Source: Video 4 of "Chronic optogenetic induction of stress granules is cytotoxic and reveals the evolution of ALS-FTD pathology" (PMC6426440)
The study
The authors use blue light to make proteins cluster in living cells, to study stress granules (RNA-protein granules in the cytoplasm) without adding a chemical or heat stress. Their tool joins CRY2 PHR, a plant domain that self-associates in blue light, and a red fluorescent protein to part of the stress granule protein G3BP1 (Opto-G3BP1).

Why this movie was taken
It is the control for a matching Opto-G3BP1 movie. Human neurons derived from induced pluripotent stem cells express Opto-Control, which is CRY2 PHR with mRuby and no G3BP1 part. Red is mRuby and shows where this protein is. Cells were exposed intermittently to a 488 nm blue laser (95% laser power, 6.5 W/cm2), each exposure followed by a red image taken with a 561 nm channel. Live spinning disk confocal; single panel. The printed clock runs from 0 to about 4 min 59 s; about 301 distinct frames suggest roughly 1 s per image. Scale bar 10 µm.

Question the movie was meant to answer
Does the distribution of the red protein in the neuron change during repeated blue light exposure, and if so, when and where?

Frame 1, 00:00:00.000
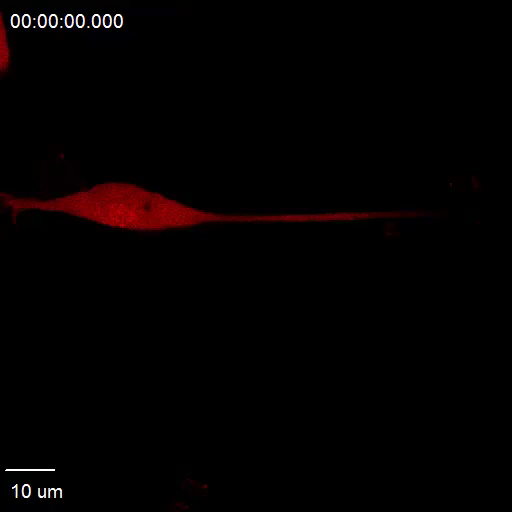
The neuron is spindle-shaped, with a cell body roughly 30 µm long, a thin process extending over 40 µm from one end and a shorter, branched process at the other. It makes Opto-Control, in which the plant photoreceptor domain CRY2 PHR is fused to mRuby. In other work, blue light excites the flavin in CRY2 and the domain self-associates within seconds, then reverts over minutes in darkness. How far it clusters depends on its concentration and on what it is fused to. G3BP1 binds RNA and partner proteins to build stress granules. Without the G3BP1 part, this neuron tests whether CRY2 self-association, or the strong laser itself, is enough to gather the protein into granules.

At the start, Opto-Control is mostly dispersed: mRuby fills the cell body and continues smoothly into both processes, with no distinct round granules. The protein is slightly richer and grainier along one side of the cell body, perhaps because cytoplasm is thicker or more crowded there; that unevenness is the baseline for judging later change. A gap 1 to 2 µm across excludes the protein, possibly a vacuole or nucleolus. No nuclear outline is clear, so the nucleus probably contains a similar concentration, though this single plane cannot prove it.

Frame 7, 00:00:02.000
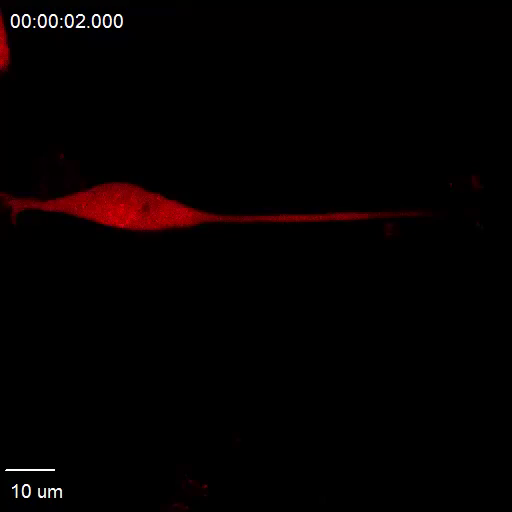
Opto-Control stays dispersed through the first two seconds of the blue light protocol. It still fills the cell body and both processes, and it is still excluded from the same small gap. The richer, grainy side of the cell body seen at the start stands out a little more, and faint specks now show more widely across the soma. They may be small CRY2 oligomers, which can form within seconds in other cells, but they are near the image noise and none is yet a distinct, persistent granule.

mRuby signal rises modestly across the soma, and the neighbouring cell at the edge also brightens. Two seconds is far too short for the neuron to make and mature new protein, and a rise shared by two cells is not redistribution. Probably the light changes mRuby's photophysics, or focus or illumination shifts slightly, so brightness alone should not be read as clustering.

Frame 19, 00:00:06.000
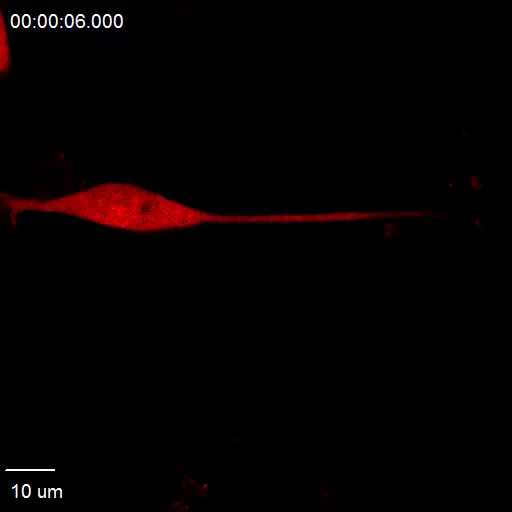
Opto-Control remains dispersed after six seconds: no round granule appears in the cell body or processes, and the faint specks seen at two seconds do not grow or hold as distinct bodies. This weakens the idea that they were early clusters, though oligomers too small to resolve could still be forming.

The main change is modest. The richer patch on one side of the soma keeps its place and looks somewhat more mottled, while the gap that excludes the protein stands out more sharply. Because patch and gap were both there at the start, existing cell structure probably still sets this pattern, with organelles dividing the cytoplasm. Weak CRY2 self-association within the patch could add to the mottling, but the rise in overall mRuby signal would also make it easier to see. The opposite side of the soma is smoother and a little dimmer, perhaps where the nucleus lies, but without a clear border.

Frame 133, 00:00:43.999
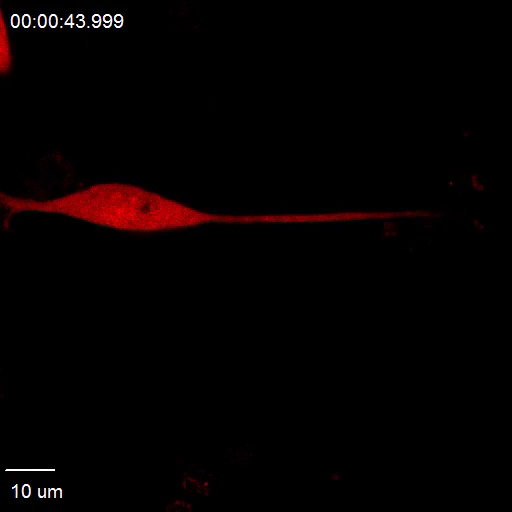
Opto-Control stays dispersed through 44 seconds of repeated blue light, with no sharp granule in the soma or either process. In other cells CRY2 can associate within seconds, so activation has probably had time to occur. Without the G3BP1 part, any oligomers here lack its RNA and protein contacts for building larger assemblies.

The rich patch in the soma becomes slightly smoother rather than condensing, which weakens the earlier suggestion that CRY2 association added to its mottling. The opposite side of the soma does the reverse: a few soft foci about 1 µm wide, one of them close to the gap, become clearer there and hold their places. They are only about 15 to 25% brighter than their surroundings. They may be pockets of the nucleus or of cytoplasm between organelles, now easier to see, but weak local association of CRY2 is also possible. The gap that excludes the protein keeps its place.

The neuron is not static: the small side branch on its shorter process shifts gradually outward by roughly 1.5 µm while the soma stays put. This is probably ordinary cytoskeletal remodelling of a neurite, though a response to the laser cannot be excluded.

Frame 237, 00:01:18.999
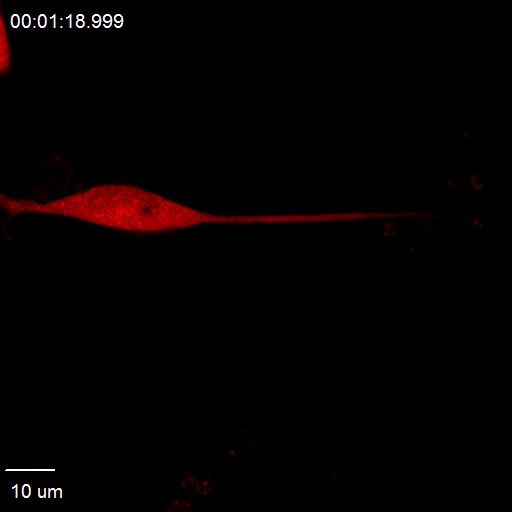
Opto-Control is still broadly dispersed after 79 seconds of repeated blue light. Single images flicker, but the underlying pattern in the soma holds: the soft foci opposite the rich region stay in place without growing steadily or sharpening, and the long process stays free of spots. A pattern this fixed suggests that nuclear or organelle structure shapes it, rather than protein gathering into mobile granules, though weak CRY2 association at these sites remains possible. The gap that excludes the protein persists but becomes smaller and less sharp, probably because the compartment shifts relative to the focal plane.

The clearer change is in the neurites. The side branch of the shorter process bows away gradually, then loses most of its mRuby signal in the later part of the interval, while the process it springs from keeps its width. The far part of the long process also dims, by nearly a third relative to the soma, while its first stretch does not. Bleaching alone cannot explain losses this local. The branch and the far process may be lifting out of the focal plane, or the branch may be thinning as its cytoskeleton and attachments rearrange; one plane cannot separate these, and phototoxic stress is possible but unproven.

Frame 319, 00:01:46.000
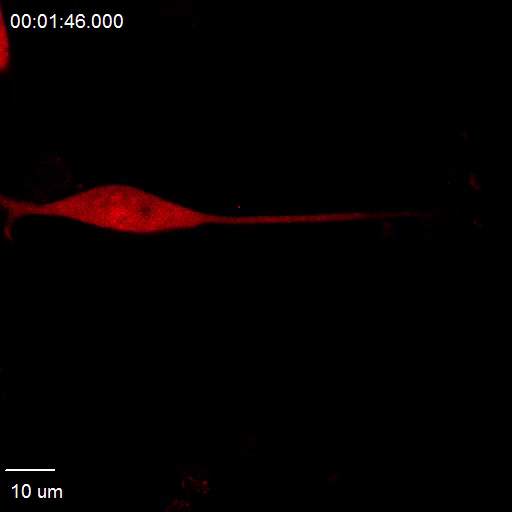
Opto-Control stays broadly dispersed after 106 seconds of repeated blue light. The richer part of the soma keeps its position and is now centred on a soft patch about 2 µm across, some 17% brighter than its surroundings. The patch has no sharp edge and the long process stays free of spots. CRY2 is known to revert over minutes, so repeated pulses should keep much of it active, and too little time is an unlikely reason for the lack of sharp granules. In HeLa cells CRY2 PHR joined to the red protein mCherry also forms few clusters by itself (PMC5482817), so self-association is probably weak here too at this concentration.

The side branch of the shorter process regains its mRuby signal, faintly at first and then as a continuous curved neurite. This recovery makes lasting thinning less likely: the branch probably moved out of the focal plane and back, or the focus drifted. The far part of the long process dims further while its first stretch does not, so the neurites are probably tilting or shifting separately through the plane. The gap that excludes the protein becomes more diffuse, consistent with a compartment shifting relative to that plane.

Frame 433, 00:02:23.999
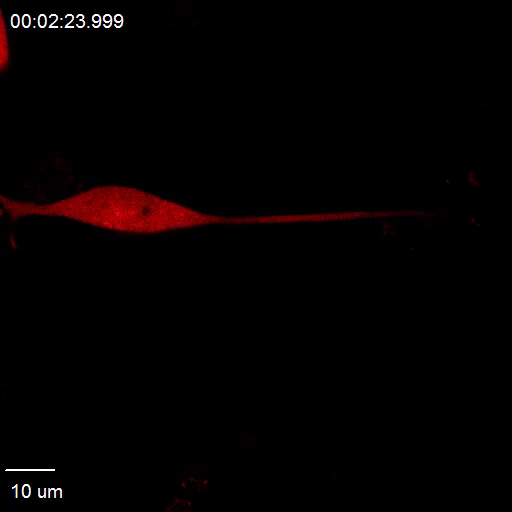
Opto-Control remains mostly dispersed, but from about 134 seconds it gathers in one compact focus near the lower edge of the soma. The focus is less than 1 µm across, roughly a quarter to a third brighter than its surroundings, and still in place at 144 seconds. It is sharper than the soft foci seen earlier, so it could be a small CRY2 assembly; it could also be a compact structure entering the plane. No comparable focus appears in the long process. The soft patch within the richer region also stays, without rounding up, so the soma as a whole shows no progressive condensation.

The gap that excludes the protein regains a sharp edge within about ten seconds and holds it. The compartment is therefore intact, and its earlier blurring was probably a change relative to the focal plane.

The side branch of the shorter process fades again, nearly vanishing by about 125 seconds, then its outer part reappears straighter and reaching about 1 µm farther from the process. This second loss and return supports a flexible neurite moving through the plane, with some real remodelling, rather than degeneration. The far part of the long process brightens again, while its first stretch begins to dim.

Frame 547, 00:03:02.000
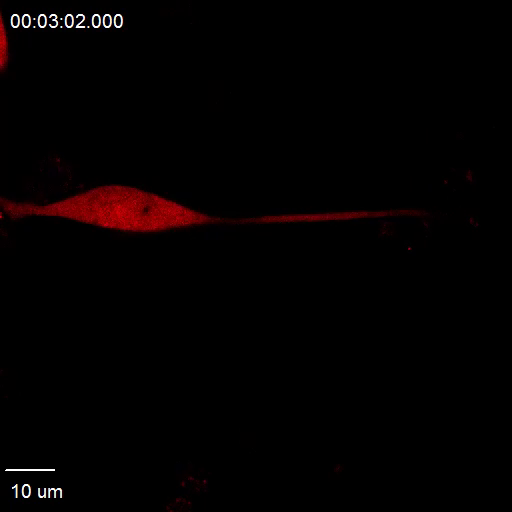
Opto-Control stays mostly dispersed after three minutes of repeated blue light, but the compact focus near the lower edge of the soma is still in place at 182 seconds. It has lasted about 50 seconds without growing, and no crowd of similar foci joins it. If it is a CRY2 assembly, self-association without the G3BP1 part builds only a rare, small one at this concentration; a structure held in the plane would look the same.

A second compact bright spot, about 1 µm across, appears beside the shorter process where the neuron leaves the imaged field, and by 182 seconds it is nearly as bright as the soma or brighter. It may be the swollen tip or a crossing piece of another branch, or a local gathering of the protein; the edge of the field hides the rest of it.

The side branch of the shorter process loses its connecting stretch first, leaving an isolated outer spot by about 163 seconds, and is almost gone by 182 seconds. Over the same period the first stretch of the long process fades by nearly half relative to the soma, without clearly narrowing, while its farther part stays bright. The neighbouring cell dims too. Changes at separate sites and in two cells probably mean that the cells and focal plane are shifting relative to each other, and the dim stretch shows no beading that would suggest damage.

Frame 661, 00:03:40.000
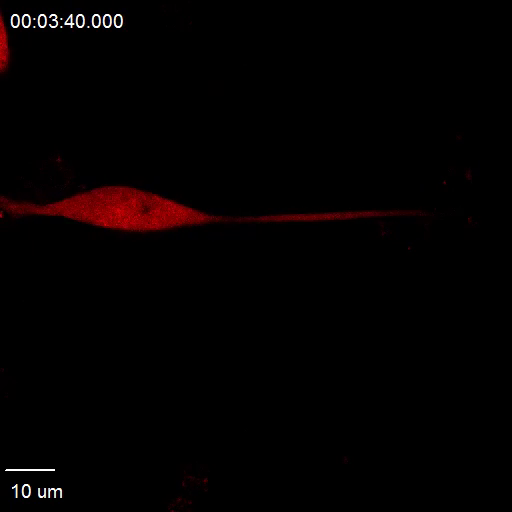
Opto-Control remains mostly dispersed after 220 seconds of repeated blue light. The compact focus near the lower edge of the soma fades into its surroundings by about 205 seconds, after roughly 70 seconds in one place. Because the pulses continue while it fades, it is not growing into a light-driven granule; it either dissolved or left the plane. The soft patch in the richer part of the soma stays, and no delayed wave of clustering follows.

The bright spot beside the shorter process, at the edge of the field, intensifies until it clearly outshines the soma, yet stays about 1 µm across. It may be a thickened branch tip or a local assembly, and with the rest of it outside the field this stays unresolved.

The gap that excludes the protein stays distinct until about 213 seconds, then becomes irregular and less sharply bounded by 220 seconds. It is probably a mobile or deformable compartment being sectioned at different levels. The first stretch of the long process regains some mRuby signal by about 200 seconds, as the neighbouring cell brightens again, which fits a partial return of focus. The stretch is continuous, without beading. The side branch of the shorter process does not return, so whether it retracted or left the plane is unresolved.

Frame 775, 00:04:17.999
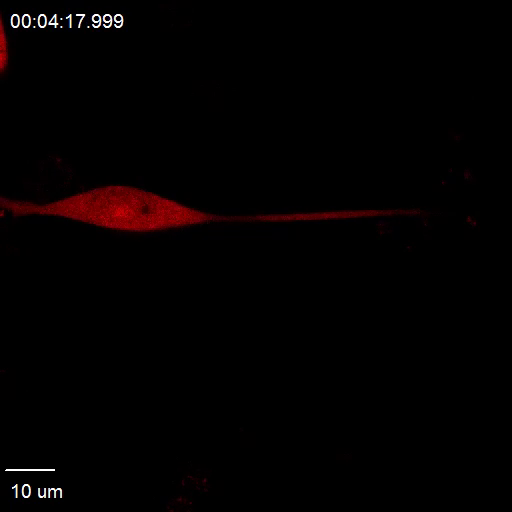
Opto-Control remains mostly dispersed after 258 seconds of repeated blue light, and its pattern within the soma is stable. The soft patch in the richer region, now easy to see as the rest of the soma dims, has kept its place and nearly the same contrast, about 20% above its surroundings, since about two minutes. A smaller focus close to the gap, one of those seen within the first minute, becomes somewhat clearer again. Both have soft edges and do not split into round granules. Places so fixed suggest cell structure, such as nuclear subregions or cytoplasm between organelles, although weak local CRY2 association remains possible.

The bright spot beside the shorter process dims until it is slightly below the soma, but it is still there after more than a minute. The gap regains a compact, dark outline and keeps its place, which again supports an intact compartment sectioned at varying levels. The first stretch of the long process stays dim but continuous, without beading, and the side branch of the shorter process has still not returned. The neuron therefore shows no obvious structural damage from the light.

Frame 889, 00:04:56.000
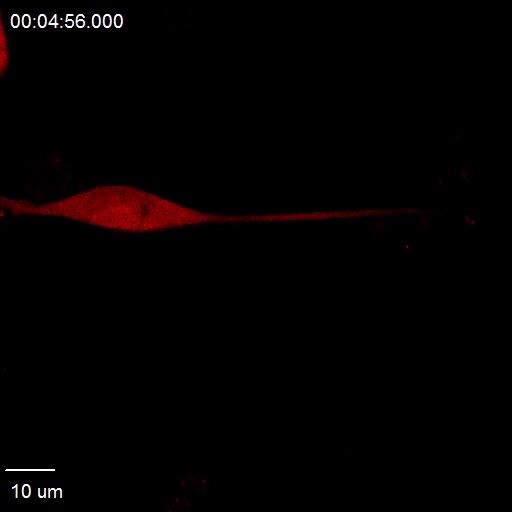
Opto-Control remains mostly dispersed at 296 seconds, near the end of nearly five minutes of repeated blue light. The soft patch in the richer region does not sharpen: it broadens slightly and loses only a few percent of its contrast, while the smaller focus close to the gap fades by about half. This makes progressive CRY2 condensation less likely and favours changing cell structure in the plane. The gap also loses its compact outline, while the first stretch of the long process regains mRuby signal, again without beading, as expected if the focal plane shifts. The side branch has not returned.

In this neuron, then, neither the laser nor CRY2 self-association at this expression level produces a growing population of granules. The exceptions are the one small focus that lasted about a minute in the soma and the bright spot beside the shorter process, which is still present at the edge of the field. If the matching Opto-G3BP1 neurons form many, that would point to a need for the G3BP1 part. Two limits remain: small oligomers would go unseen, and Opto-Control lacks G3BP1, so it might not mark stress granules made from the cell's own proteins.

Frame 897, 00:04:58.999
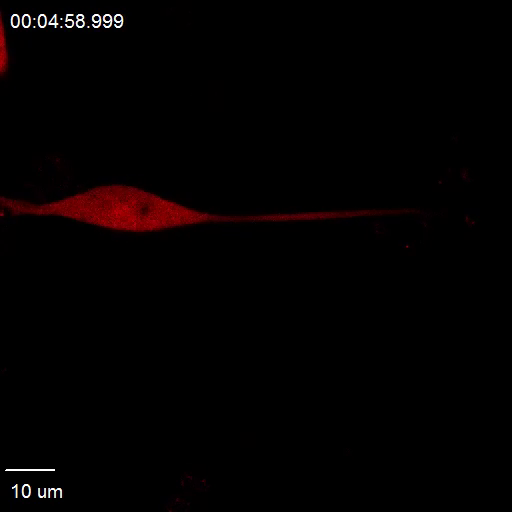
Opto-Control shows no further change in distribution through the last three seconds, so the movie ends, at 299 seconds, without a population of granules in the soma or the long process. The richer side of the soma keeps its place and soft patch, and the small differences are no larger than the flicker between images. The bright spot beside the shorter process is still present at the edge of the field, its nature unresolved.

The gap that excludes the protein looks compact again, after its outline had blurred. So rapid a return fits an intact compartment moving slightly relative to the focal plane, rather than one breaking down late in the light exposure. The soma keeps its spindle shape and the long process stays continuous and unbeaded, so the neuron still shows no obvious structural damage. The side branch of the shorter process remains absent, and whether it retracted or left the plane is unresolved.

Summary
CRY2 PHR self-associates in blue light and, in other work, reverts over minutes in darkness. Opto-Control carries this domain and mRuby without the G3BP1 part that binds RNA and stress granule partners, so it tests whether self-association or the laser alone can build granules. At 0 s the protein is dispersed through the neuron's soma and processes, richer on one side of the soma and excluded from a small gap. Soft foci about 1 µm wide become clearer within the first minute, and the rich region centres on a soft patch about 2 µm across by about 106 s; these keep their places and do not sharpen. One compact focus near the lower edge of the soma lasts from about 134 to 205 s, then fades. A bright spot appears beside the shorter process at the edge of the field after about 165 s and remains at 299 s. The gap blurs and sharpens, parts of the long process dim and partly recover, and the side branch of the shorter process fades, returns and is finally absent, probably through movement relative to the focal plane, with some neurite remodelling. The soma and long process show no obvious damage.

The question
There is no general redistribution. Opto-Control stays mostly dispersed during 299 s of repeated blue light, and no growing population of granules forms in the soma or long process. Two local exceptions are the small focus in the soma, which fades although the light pulses continue, and the unresolved spot at the edge of the field. In the matching Opto-G3BP1 movie bright puncta appear within about 20 s and become stronger, many at the base of the long process, so this control differs clearly. The movie answers the question well for granules of that kind, but only partly for CRY2 activity: it cannot show that the domain was activated, exclude small oligomers, or report granules made by the cell's own proteins. Each movie follows one neuron in one plane, and expression may differ between them.

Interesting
1. The bright spot beside the shorter process outshines the soma at about 216 to 232 s, then dims but persists. It could be a swollen branch tip, a crossing neurite or a real Opto-Control cluster, perhaps of the same kind as the one-minute focus in the soma. I am confident that both spots are real, but unsure what they are. A membrane marker, a wider field and photobleaching recovery would separate these.

2. The protein-excluding gap and the soft foci keep their places for five minutes. The gap could be a nucleolus, which would place the nucleus around it, or a vacuole; the foci may mark nuclear or organelle structure. I am confident that they persist, but unsure what they are. DNA and nucleolar or lysosomal dyes with z-stacks would tell.

3. mRuby signal in the soma rises by about a third within 8 s, then declines steadily from about 30 s, ending nearly 30% below its peak. The neighbour also rises early, and the Opto-G3BP1 neuron rises by about a quarter, so the rise does not depend on clustering. Light-driven mRuby photophysics followed by bleaching is plausible, but a calcium sensor built from mRuby showed no comparable blue photoactivation (PMC3586699), and laser warm-up could contribute; my confidence is low to moderate. Imaging mRuby alone with and without 488 nm pulses, alongside a stable reference, would separate them.

